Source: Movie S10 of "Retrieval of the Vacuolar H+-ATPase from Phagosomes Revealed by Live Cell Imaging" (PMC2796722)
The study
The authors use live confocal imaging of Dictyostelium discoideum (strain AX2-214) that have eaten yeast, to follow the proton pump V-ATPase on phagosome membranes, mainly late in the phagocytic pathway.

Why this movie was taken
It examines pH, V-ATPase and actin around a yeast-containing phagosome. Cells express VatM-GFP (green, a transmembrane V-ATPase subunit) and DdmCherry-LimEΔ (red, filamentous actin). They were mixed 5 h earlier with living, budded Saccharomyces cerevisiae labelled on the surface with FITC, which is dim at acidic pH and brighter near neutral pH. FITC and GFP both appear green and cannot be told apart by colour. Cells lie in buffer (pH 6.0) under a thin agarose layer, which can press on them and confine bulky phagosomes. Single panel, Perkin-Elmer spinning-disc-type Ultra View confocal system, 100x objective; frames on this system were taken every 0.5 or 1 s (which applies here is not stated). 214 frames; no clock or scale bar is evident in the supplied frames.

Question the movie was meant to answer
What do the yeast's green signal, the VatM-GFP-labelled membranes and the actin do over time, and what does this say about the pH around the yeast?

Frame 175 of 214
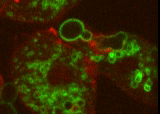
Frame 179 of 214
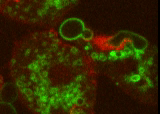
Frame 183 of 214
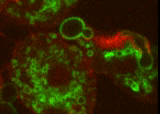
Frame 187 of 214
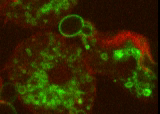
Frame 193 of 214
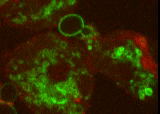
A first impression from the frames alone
F-actin travels inward along the emptied phagosome, with assembly ahead and loss behind, driving the lumen deeper instead of out. Seen: LimEΔ is confined to the exit side and underside at 175-177. It covers the exit pocket at 183 while an actin-free round bulb bulges deeper, then overtakes the bulb at 187-189. By 193-195 it has faded at the original exit. Established: actin coats can assemble on late endosomes and on fused secretory vesicles, where they usually push content out through a pore. Inference: this behaves like a self-propagating wave on an internal membrane, squeezing like peristalsis away from the pore. The background does not predict a direction or a clearing rear.

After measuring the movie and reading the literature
Actin tail pushes a recycled vacuole inward
As an amoeba expels a yeast too early, part of the yeast's compartment comes away and moves deeper into the cell with actin assembling at its back and fading behind it, which the authors already reported; only a later spread of actin to its front is extra detail.

Not tested here: there is no z-stack, drug, myosin label or lumen dye for this cell, so the cause of movement is inferred. What follows is one event in one plane, compared with two other movies.

When a Dictyostelium cell confined under agarose expels a yeast too early, the yeast's compartment swells and its inner part leaves the bud and runs deeper into the cell. The first reader saw actin travel inward along an 'emptied phagosome' and proposed a wave that squeezes the lumen away from the pore.

The travelling actin is real. Its front moves at 3.8-4.0 pixels per frame whichever of four thresholds is used, places along the route brighten and darken in order, and drift, saturation, repeated frames and bleaching do not explain it.

The squeezing wave is not supported. The vacuole's rear edge moves as fast as the actin front, and in-plane area does not fall over frames 178-183. One measurement does favour a wave: at 172-176 actin spreads from almost none to about 0.6 of the outline, at every threshold. After that coverage falls or stays flat, depending on threshold. The simplest reading is a brief spread over the rear and underside, then transport ahead of a tail that turns over.

Later the vacuole is covered in actin. This begins partly with a separate patch on its outer face at 181-183, with bare membrane between patch and tail, and it leaves an actin-coated ring until about 199. The image edge cuts off part of this phase.

Rear actin occurs in 3 of 3 actin-labelled events (S10, S11, S13). Late front-face actin occurs in 2 of 3: in S13 the front rises from 53 to 244 grey levels as the rear falls from 222 to 175, and the vacuole is driven back; in S11 the front stays at 64-73. Contact with the cell edge as the trigger is a guess.

The source paper already reports the core. It presents this event in Figure 6A as a separated, V-ATPase-rich vacuole propelled by actin at its rear, and its abstract names both coat and tail. Figures 7, 9, 11 and S4 agree. In Figure S3, dye stays in the separated vacuole and later concentrates, which argues against an open pore, though in another cell without an actin label. Figures 5, 8 and 10 do not change this. The nearest outside case I opened, directional actin on fly secretory vesicles (PMC4686765), drives content outward. What remains is a small detail: actin on the vacuole's front in two of three events.

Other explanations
1. Self-propagating wave with peristaltic squeezing. For: ordered front and rear in the kymograph, membrane coverage rising from 0 to 0.59 at 171-176 at all thresholds, later coverage. Against: from 176 coverage falls or stays flat, front and vacuole rear move together, area is flat at 178-183, a second patch starts elsewhere. About 10%; a short initial spread is real on any reading.
2. Tilted static coat sliding through focus. For: single plane. Against: thresholded red rises from 13,700 to 45,800 then falls to 7,500, a new patch, and a rear tail in S11 and S13. About 3% as main cause; cannot be excluded for 184-190.
3. Flow or pressure moves the lumen and actin only follows. For: the compartment swells before actin appears (164-171), and no drug test exists. Against: S11 and S13 show the tail without a neighbouring cell pressing. About 8%.
4. Emptied phagosome still open outside. For: neck unclear at 172-175; FITC brightening shows the lumen was briefly connected. Against: bounded rear tip by 178, dextran kept in Fig S3. About 10%; not exclusive of a tail.

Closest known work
PMC2796722 (source; opened): nearest. Same event, direction and rear-actin propulsion; left over are tail kinetics and the later front-face actin.
PMC4686765 (opened at passages): fruit-fly salivary gland; actin spreads directionally from the plasma membrane onto fused secretory vesicles, but content goes out. It resembles the initial spread at 172-176.
PMC2920849 (opened at passages): actin flashes on Cryptococcus phagosomes appear to hinder expulsion; no tail-driven vacuole.
PMC2851664 (abstract only): treadmilling actin waves on the Dictyostelium plasma membrane, not an internal membrane.
PMC4359923 (abstract only): actomyosin compresses fused lamellar bodies outward.

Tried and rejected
Drift, duplicates, saturation and bleaching as causes. Outlines at 173, 174 and 177 leaked and were not used for area or coverage. My first statement that coverage does not grow from 175 was too strong: it grows to 176 at all thresholds, and after 178 its fall depends on threshold. Fixed-point tail turnover in S13 was unusable because the vacuole re-crossed the points. S11 and S13 sectors were placed by hand, and S13 red is near saturation, so those values are comparative only. S9 cannot test actin. Searches 17-20, 28, 29, 34, 35 found no separate report of this vacuole.

